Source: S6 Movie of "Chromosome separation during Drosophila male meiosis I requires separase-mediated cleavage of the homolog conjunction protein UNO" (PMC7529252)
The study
Drosophila males pair homologous chromosomes into bivalents without recombination. The authors study UNO, a protein co-purified from testes with the known homolog conjunction proteins MNM and SNM, and film it in living spermatocytes dissected from pupal or young adult males.

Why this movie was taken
It is the separase-depleted counterpart of movies with separase activity intact. One representative spermatocyte is followed through meiosis I. A thr RNAi transgene, driven in spermatocytes (bam-GAL4-VP16), depletes THR, an essential activator of the protease separase. Magenta: His2Av-mRFP (histone, chromatin). Green: UNO-EGFP, expressed with the same driver; the caption does not say that endogenous UNO is missing. Single panel, spinning disc confocal, 60x, 25°C; each frame is a maximum intensity projection of 30 planes 500 nm apart, one every 45 s. The printed clock (h:min:s) runs from 0:00:00 to 2:25:30. Scale bar 3 µm.

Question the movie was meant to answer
How do the UNO-EGFP signal and the chromosomes behave over time in a spermatocyte depleted of separase activity?

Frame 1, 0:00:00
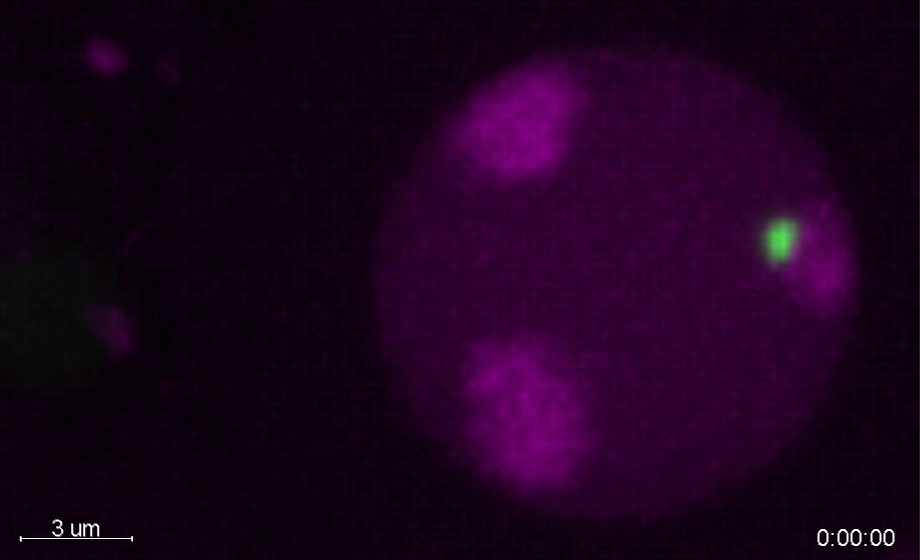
The cell is a primary spermatocyte still in late prophase I, before nuclear envelope breakdown. Its His2Av-mRFP chromatin forms three separate, loosely condensed territories against the periphery of a nucleus about 13 µm across. Unincorporated histone fills that nucleus up to a sharp round edge, so the envelope is probably intact.

Drosophila males make no crossovers, so homologs must be held together another way. MNM and SNM are known to provide this conjunction, and UNO co-purifies with them. The linkage has to resist spindle pulling until each bivalent is bioriented, then disappear at anaphase I so homologs can part. Two territories are probably the large autosomal bivalents, chromosomes 2 and 3. The smaller, fainter one is probably the X-Y pair, because UNO-EGFP is concentrated in a single compact spot at its inner side. In other work, conjunction proteins sit on rDNA repeats in foci within the nucleolus, which coalesce into one large dot at the X-Y pairing site as meiosis I begins; autosomal dots are much smaller and often lost in background (PMC9767379). Two such dots, each only about 1% as bright as the X-Y spot, are just detectable on one autosomal territory and at its edge. The tiny fourth chromosome is not resolved.

THR depletion should leave separase largely inactive. The test is whether UNO then persists and homologs stay joined once the cell attempts anaphase. Nothing here yet shows a defect, since separase normally acts later.

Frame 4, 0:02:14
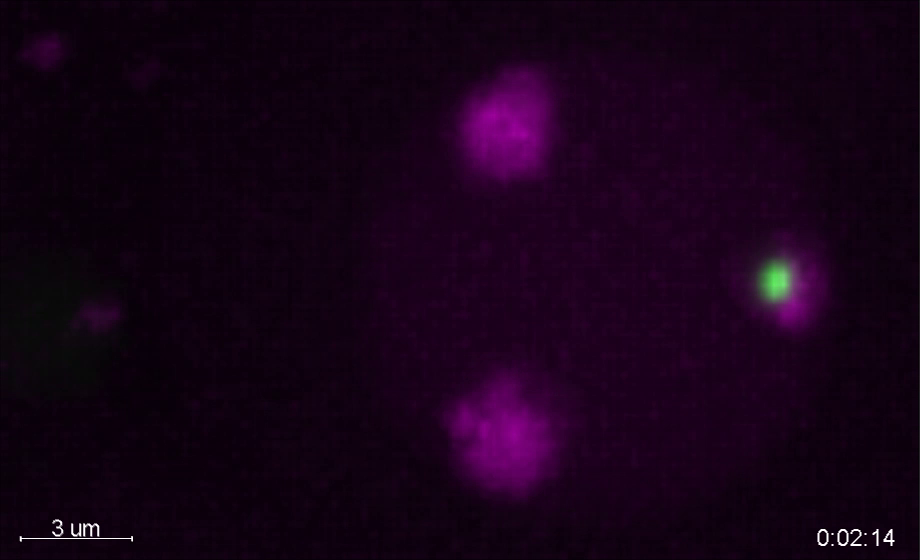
The spermatocyte has entered meiosis I: its nuclear envelope has lost its barrier function. Unincorporated His2Av-mRFP, initially far above the cytoplasmic level, has lost about a third of that excess by 0:01:29 and nearly two thirds by 0:02:14, so it is falling fast but is not yet level with the cytoplasm. The cytoplasmic signal rises slightly and the chromatin brightens meanwhile, so bleaching is not the cause. Histone is escaping into the much larger cytoplasm, probably after CDK1 opens the nuclear pores. In other work, fly spermatocytes keep envelope membranes around the spindle at this stage, so this shows permeability rather than complete disassembly.

All three bivalents condense at the same time, becoming smaller, denser and rounder. They also draw slightly inward, probably as chromatin contacts with the envelope loosen. The three remain far apart, with no sign yet of congression.

UNO-EGFP stays a compact, bright spot on the presumed X-Y bivalent, whose chromatin now packs closely against it. Prometaphase entry and condensation therefore do not remove UNO. This is no test of separase yet, which normally acts at anaphase.

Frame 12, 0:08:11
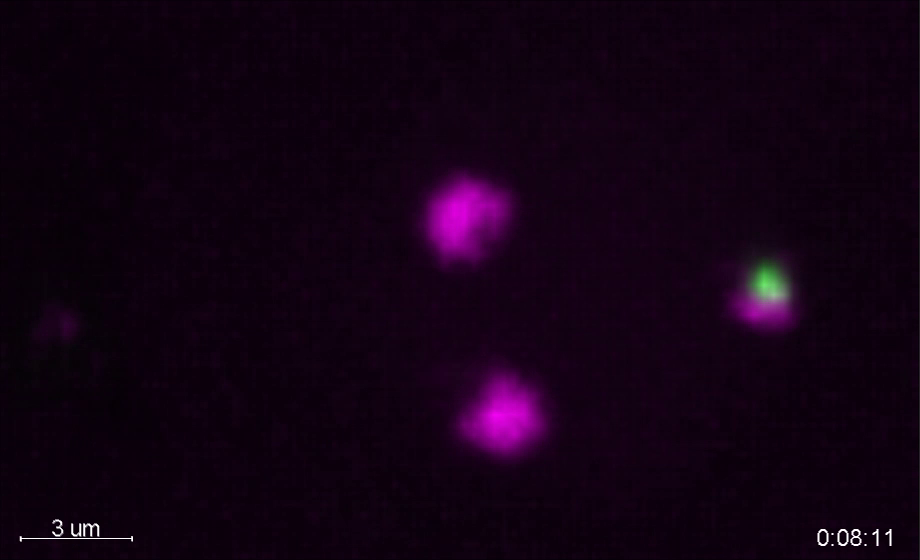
The spermatocyte is in early prometaphase I: its bivalents keep condensing and have begun to move, but they have not gathered. The two presumed autosomal bivalents shrink from nearly 3 µm to a little over 2 µm across while their His2Av-mRFP signal brightens, as expected when condensin-driven compaction packs the same chromatin more tightly.

Their projected separation falls from about 8 to 5.5 µm in two steps, just after 0:02:58 and again after 0:05:57, with a pause between. The upper bivalent does most of the travelling. Such uneven movement suggests kinetochores intermittently capturing spindle microtubules, though the spindle is unlabelled. Each bivalent moves as one mass, so its homologs probably remain joined.

The presumed X-Y bivalent stays 7 to 8 µm from the others but turns: its UNO-EGFP spot, first facing the nuclear interior, now sits to one side of the chromatin. UNO remains bright and attached throughout, as expected before anaphase with or without separase.

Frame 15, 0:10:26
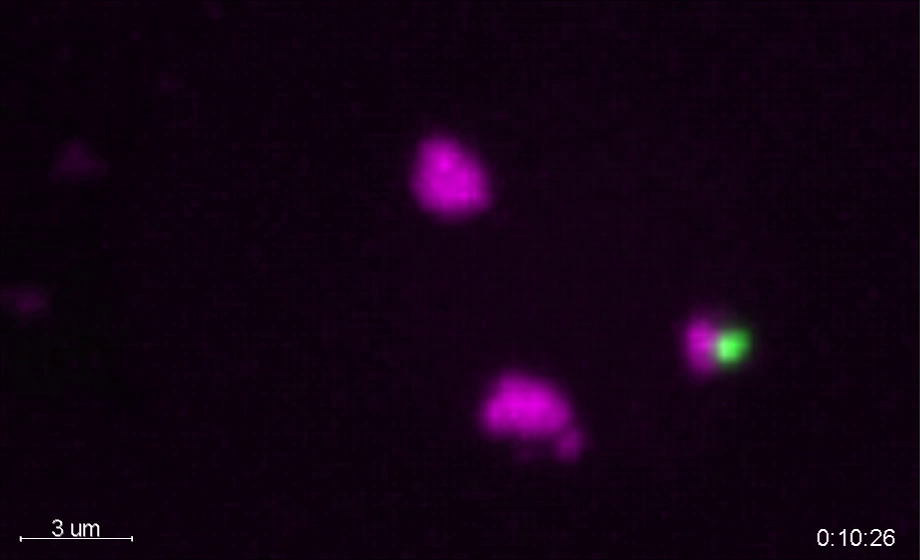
The bivalents are still being pulled about individually in prometaphase I. After little net movement until 0:09:41, all three move within a single 45 s interval. The presumed X-Y bivalent travels nearly 2 µm toward the lower autosomal bivalent, closing their projected gap from about 8 to 5.3 µm. The two autosomal bivalents meanwhile part from about 5 to 6.6 µm, undoing most of their earlier approach. Because the directions differ, this is not whole-cell drift. Probably microtubule attachments are being made, lost and corrected before stable biorientation.

Both autosomal bivalents change outline, the upper one lengthening and then rounding up, as tugging or rotation would produce. A small, dimmer knob appears beside the lower one. It could be a protruding chromosome region or the fourth chromosome emerging from behind the larger mass.

The X-Y bivalent also turns, swinging its bright UNO-EGFP spot to the side facing away from the autosomes. UNO stays attached through this movement, and no homologs visibly separate.

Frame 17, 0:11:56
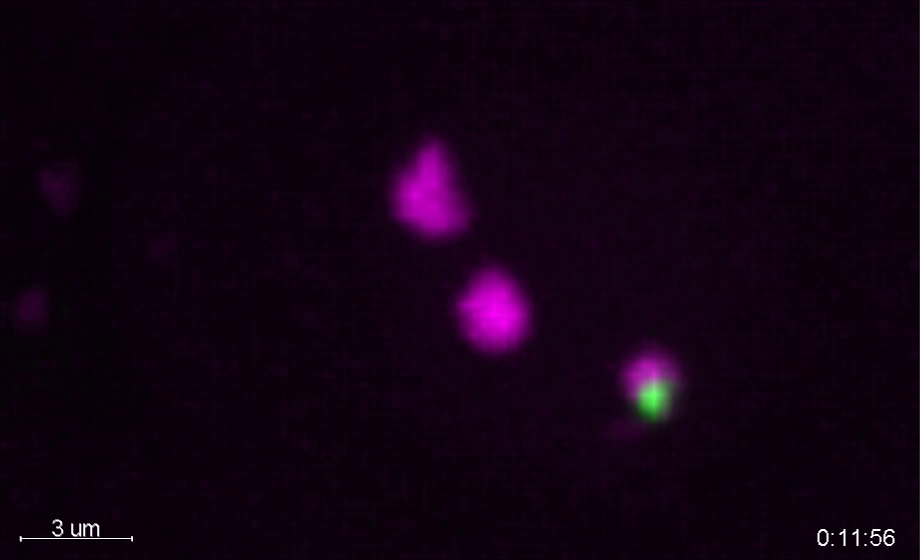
The spermatocyte is beginning to bring its autosomal bivalents together, though prometaphase I movements remain erratic. Until 0:11:11 these two bivalents stay about 6.5 µm apart. The lower one then travels roughly 2.5 µm toward the other within 45 s, cutting their projected gap to about 3.6 µm. That speed, above 3 µm/min, fits transport along spindle microtubules rather than diffusion. It could be the start of congression, but earlier approaches were reversed.

The upper bivalent draws out into a tapered tip pointing away from its neighbour, as poleward pull on a kinetochore might produce. The lower bends, then rounds up. Its small knob is no longer beside it after the jump; a faint streak below the presumed X-Y bivalent could be the same body. This favours a separate fourth chromosome, though the knob may simply have folded in.

The X-Y bivalent shifts and turns again, swinging its UNO-EGFP spot to the opposite side from the autosomes' path. UNO stays compact and attached, and no homologs visibly part.

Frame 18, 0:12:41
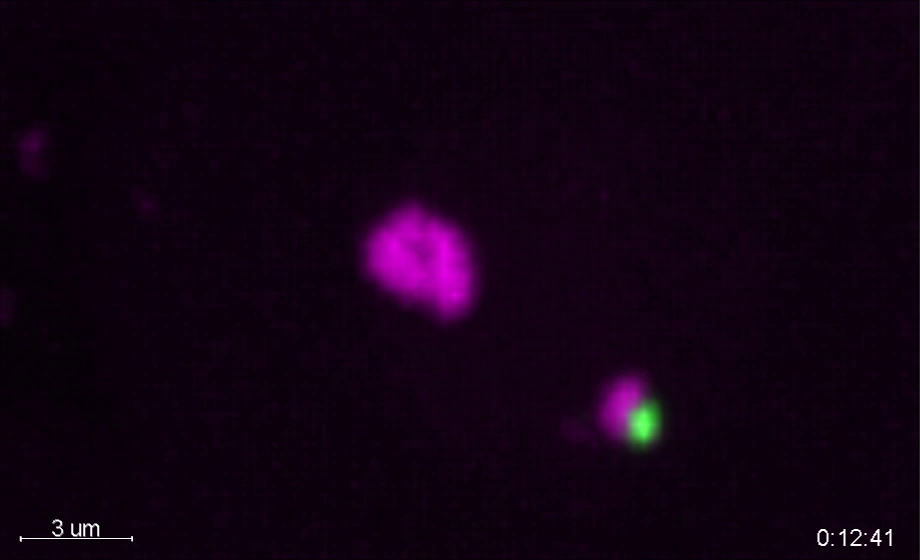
The two presumed autosomal bivalents now come together, the clearest step toward congression so far. Each travels roughly 1.5 to 2 µm toward the other in 45 s, closing their 3.6 µm gap into one mass about 3 µm across. A dimmer seam inside the mass suggests two bivalents lying side by side rather than fused chromatin. Because both move, opposing microtubule forces are probably drawing them toward the spindle equator. The projection hides depth, however, so they could be overlapping at different levels, and their earlier approaches were reversed.

The presumed X-Y bivalent has not joined them. It shifts by only about 1 µm and stays nearly 7 µm away, so it probably still lacks balanced attachment to both poles. The faint body that may be the fourth chromosome remains near it, also apart from the autosomes. It carries its own very weak UNO-EGFP dot, as a small conjoined bivalent would.

UNO-EGFP stays a compact, bright spot on the X-Y side facing away from the autosomes. With chromosomes still gathering, its persistence is not yet evidence of separase loss.

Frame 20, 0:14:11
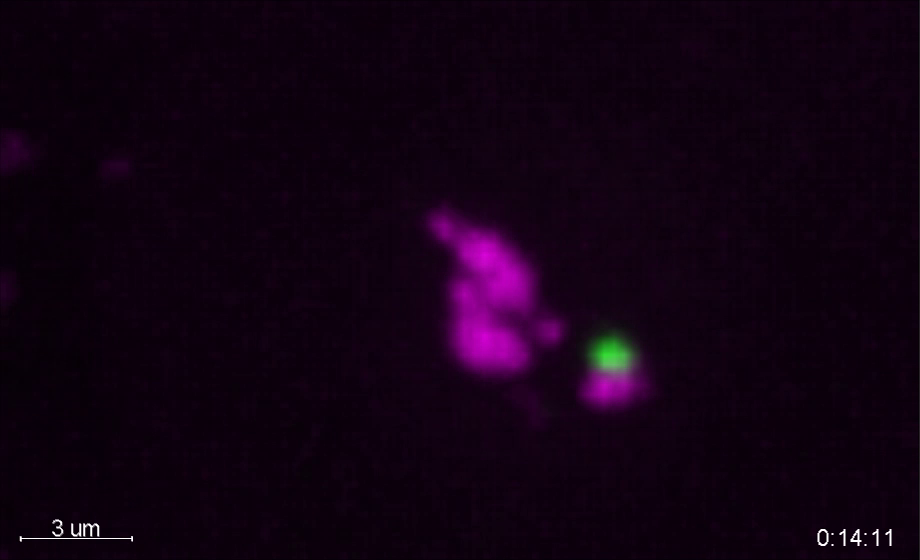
The spermatocyte is now gathering all three bivalents, with the presumed X-Y pair finally closing on the autosomes. Their projected gap shrinks from about 7 to 4 µm: the X-Y bivalent first travels about 1.5 µm toward them, then the autosomes shift a similar distance toward it. This fits continuing congression on spindle microtubules.

The autosomal bivalents slide from side by side to nearly end to end, about 5 µm long together, and a gap now shows between parts of them. They were therefore never fused. The upper one again draws out a narrow tip, probably a centromeric region under poleward pull, but no homologs clearly part.

A small knob appears beside the autosomes while the faint streak persists separately, so this new knob is not the same body. The streak keeps a very weak UNO-EGFP dot of its own at 0:13:26 and 0:14:11, so it is probably the small fourth-chromosome bivalent. The knob, which has no visible dot, may be a protruding autosomal region.

UNO-EGFP remains one compact bright spot as the X-Y bivalent turns, swinging from its far side to a flank. X-Y conjunction probably still holds, as expected before anaphase.

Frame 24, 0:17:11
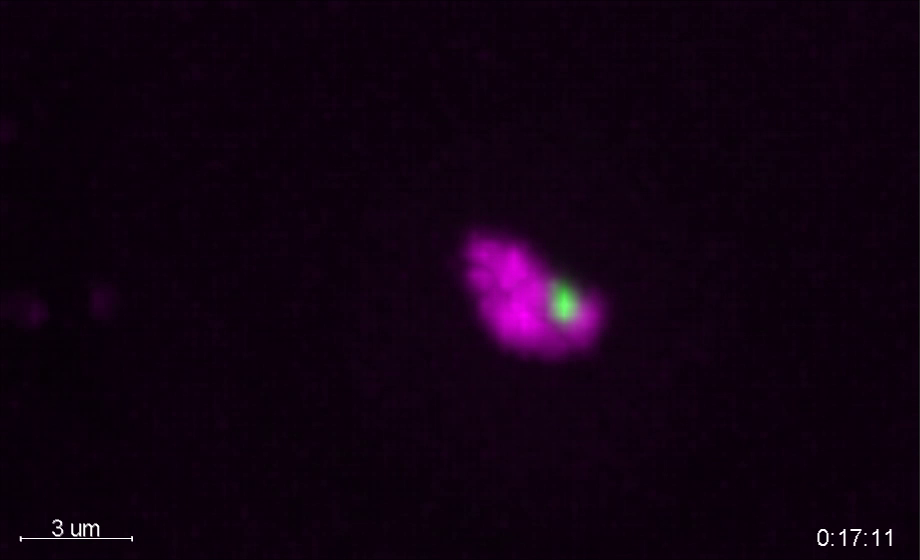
The spermatocyte completes the gathering of its bivalents, with the presumed X-Y pair joining the autosomes in one compact mass about 4 µm long. The X-Y bivalent closes from nearly 4 µm to about 2 µm, centre to centre, over three minutes. This approach is slower and steadier than the earlier jumps, suggesting that opposing kinetochore pulls are becoming balanced. The cell is probably at or near metaphase I, although biorientation cannot be confirmed without a labelled spindle.

The autosomal bivalents also draw together: the gap between them closes and the narrow tip largely retracts. The small knob lies between the autosomes and X-Y until about 0:15:41, then is no longer distinct, probably merging into the mass or being hidden in projection. The faint streak also fades from view, so the probable fourth chromosome can no longer be followed.

UNO-EGFP becomes narrower but brighter at its peak, now lying between the autosomes and most of the X-Y chromatin. Its total signal changes by only about a tenth, so compaction, rotation or tension probably reshapes the spot without UNO being lost.

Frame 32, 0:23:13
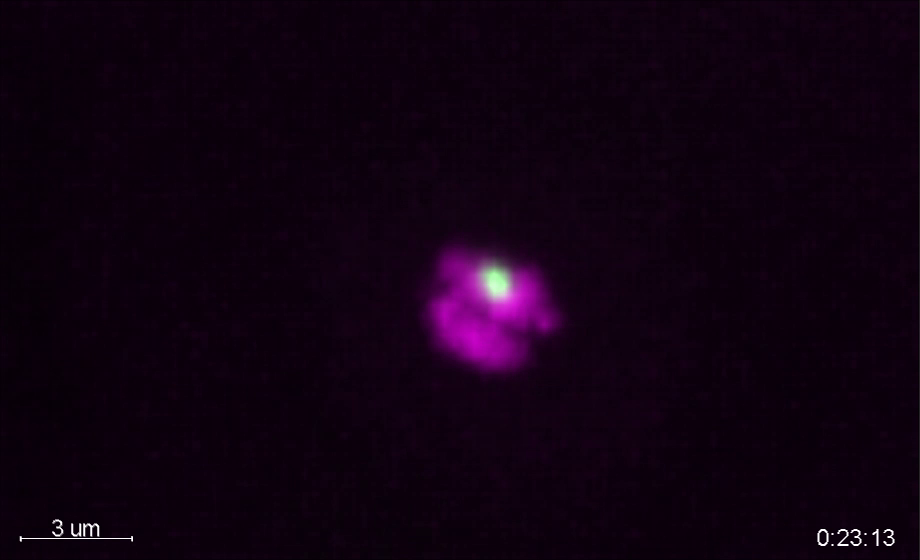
The spermatocyte keeps its bivalents gathered in one group but rearranges them, and no anaphase movement has begun. A narrow chromatin tip extends again by 0:17:56, persists at 0:19:27 and has largely drawn back by 0:20:12, probably because kinetochore pull on one bivalent is still fluctuating.

The group then changes from an elongated mass about 4 µm long to a rounder one about 3.5 µm across. Dim clefts open within it, and its His2Av-mRFP signal becomes less intense. Probably the group turns so that bivalents overlap less in projection, as a metaphase plate viewed more face-on would, although some bleaching could contribute. The clefts therefore more likely separate neighbouring bivalents than parting homologs. A small point of chromatin projects from one side by 0:22:28, but it cannot be assigned to a chromosome.

UNO-EGFP remains one bright spot, now overlapping chromatin near the group's edge. Conjunction probably still holds, but with no anaphase attempt yet, this does not test separase dependence.

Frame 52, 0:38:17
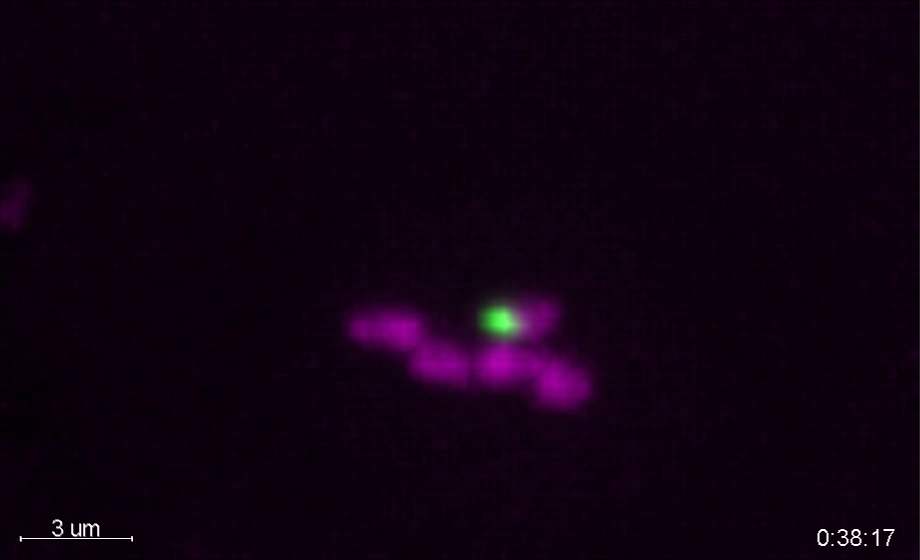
The spermatocyte abruptly loosens its gathered bivalents, possibly the start of an anaphase attempt. Until 0:33:01 the group only turns and shifts, staying about 3.5 to 4 µm across. It begins to spread by 0:36:02, and by 0:38:17 the autosomal chromatin forms a chain almost 7 µm long.

The chain has four lobes, 1.5 to 2 µm apart and nearly touching. They could be the homologs of two autosomal bivalents, pulled apart but still connected, as expected if separase cannot release conjunction. However, the spindle is unlabelled, so this could also be a loosening metaphase plate turned edge-on, with bivalents or chromosome arms as lobes. No chromatin has moved away as two distinct polar sets.

The X-Y bivalent stays beside the chain. UNO-EGFP remains one compact, bright spot there, with clear chromatin on only one side, so the second homolog is not resolved. UNO's persistence becomes evidence about separase only if anaphase has truly begun.

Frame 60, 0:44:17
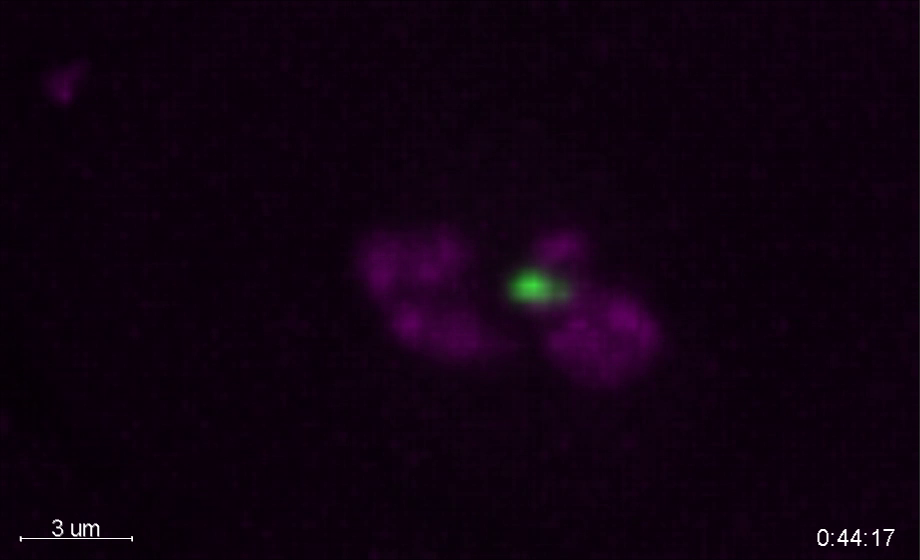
The spermatocyte attempts anaphase I, but its chromosomes recoil instead of parting, and it then leaves meiosis I anyway. The chain opens in its middle by 0:39:02, and its two lobe pairs go from about 3 to 4.6 µm apart, centre to centre, by 0:40:33. Within the pair next to X-Y, the outer lobe also pulls away, from 1.5 to 2.5 µm at 0:39:48. It then springs back and has merged with its partner by 0:41:18. Such stretch and recoil suggests poleward pull on homologs that are still conjoined, although the lobes cannot be identified as homologs. The other pair keeps its spacing and sends a thin strand across the gap, possibly stretched, unresolved chromatin.

From about 0:41:18 the lobes swell, dim and turn patchy, as chromatin does when it decondenses. Falling CDK1 activity probably drives this despite THR depletion.

UNO-EGFP persists as one spot. It is drawn out to about 1.4 µm at 0:41:18, with a tail toward the X-Y chromatin, then shortens, perhaps because tension on X-Y conjunction relaxes. Its total signal falls only about 10%. In the separase-active companion movie, the spot vanishes within about 90 s as chromosomes part, so persistence here supports a need for separase in removing UNO.

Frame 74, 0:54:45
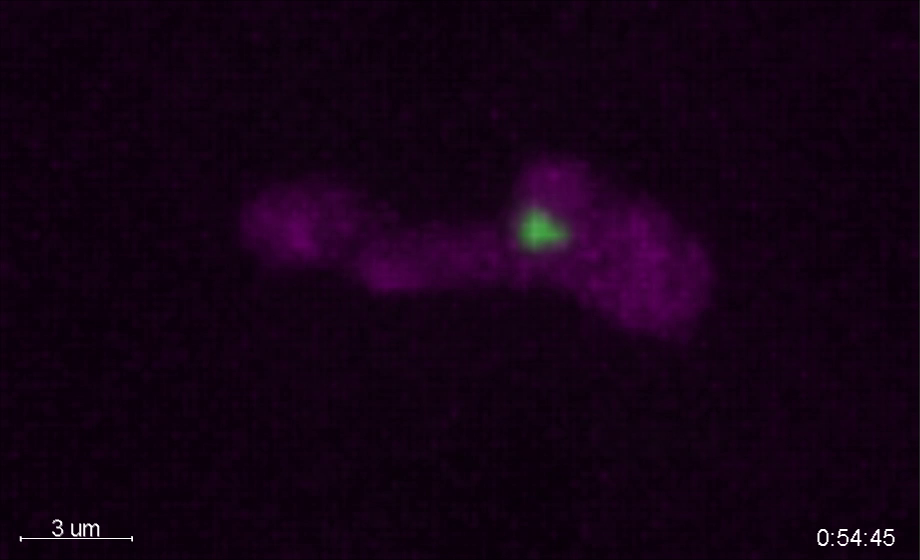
The spermatocyte is now stretching decondensing chromatin that fails to part, which strengthens the case for exit from meiosis I with unresolved chromosomes. By 0:45:47 the lobe nearest the gap reaches the opposite group, and by 0:48:01 continuous chromatin spans it. The lobes keep swelling and become more even, as falling CDK1 activity would predict, although a few dense foci last to about 0:50.

The whole mass then lengthens from about 9.5 µm at 0:49:31 to nearly 13 µm at 0:54:00, fairly steadily at 0.7 to 0.8 µm/min, drawing one lobe into a strap. Decondensation alone would not stretch it along one axis. Late spindle elongation probably pulls it, though the spindle is unlabelled, and no furrow is clear yet. The earlier gap was therefore probably incomplete, with the faint strand an early sign of this bridge. Without crossovers, sister cohesion alone would not join homologs, so unreleased conjunction is the likelier link. In other work, THR depletion gives no meiosis I bridges when conjunction is absent in mnm or snm mutants (PMC4847790).

UNO-EGFP persists as one spot between the presumed X-Y chromatin and the bridge, becoming broader and triangular. Its peak dims as its area grows, but its total signal hardly changes, so UNO spreads with its loosening chromatin and is not being lost.

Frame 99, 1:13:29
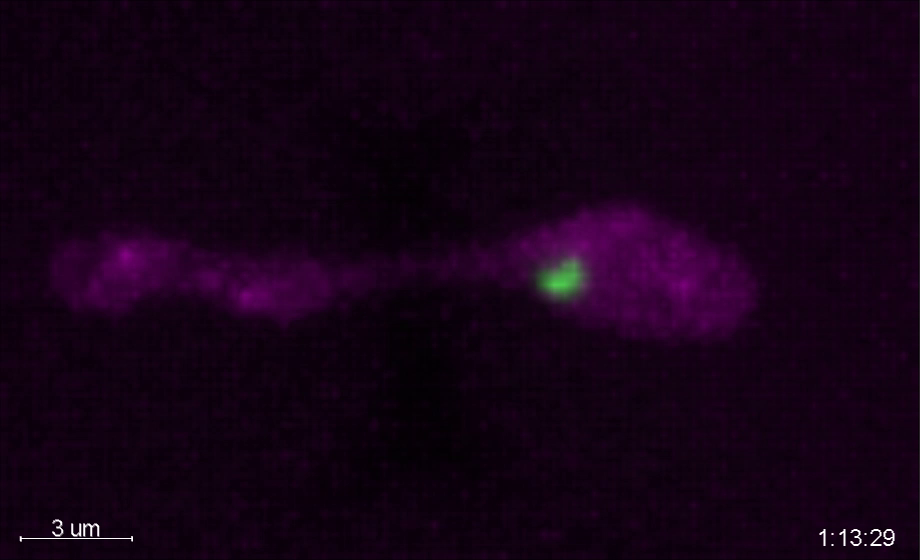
The spermatocyte is now dividing its cytoplasm across chromatin that has not separated, so exit from meiosis I is nearly certain despite THR depletion. Two wedges lacking the faint cytoplasmic His2Av-mRFP appear on opposite sides by about 0:57:44 and advance toward the bridge, nearly reaching it by 1:13:29. They are probably the ingressing cleavage furrow.

The chromatin lengthens from about 13 to nearly 18 µm by 1:00:44, then only to 19 µm. The fast phase fits late spindle elongation. Afterward, mainly the middle thins, drawn out or squeezed as the furrow closes, while both ends stay decondensed. This continuous bridge shows that segregation failed, probably because homolog conjunction on one or more bivalents was not released. Similar telophase I bridges follow THR depletion in fixed cells (PMC4847790).

UNO-EGFP persists as one compact spot at the bridge's base, entirely on the side with the larger chromatin mass. If it still marks X-Y pairing, both sex chromosomes are probably entering one daughter. Persistence through cytokinesis strongly supports separase-dependent UNO removal, given that the spot disappears at anaphase onset in the separase-active companion movie.

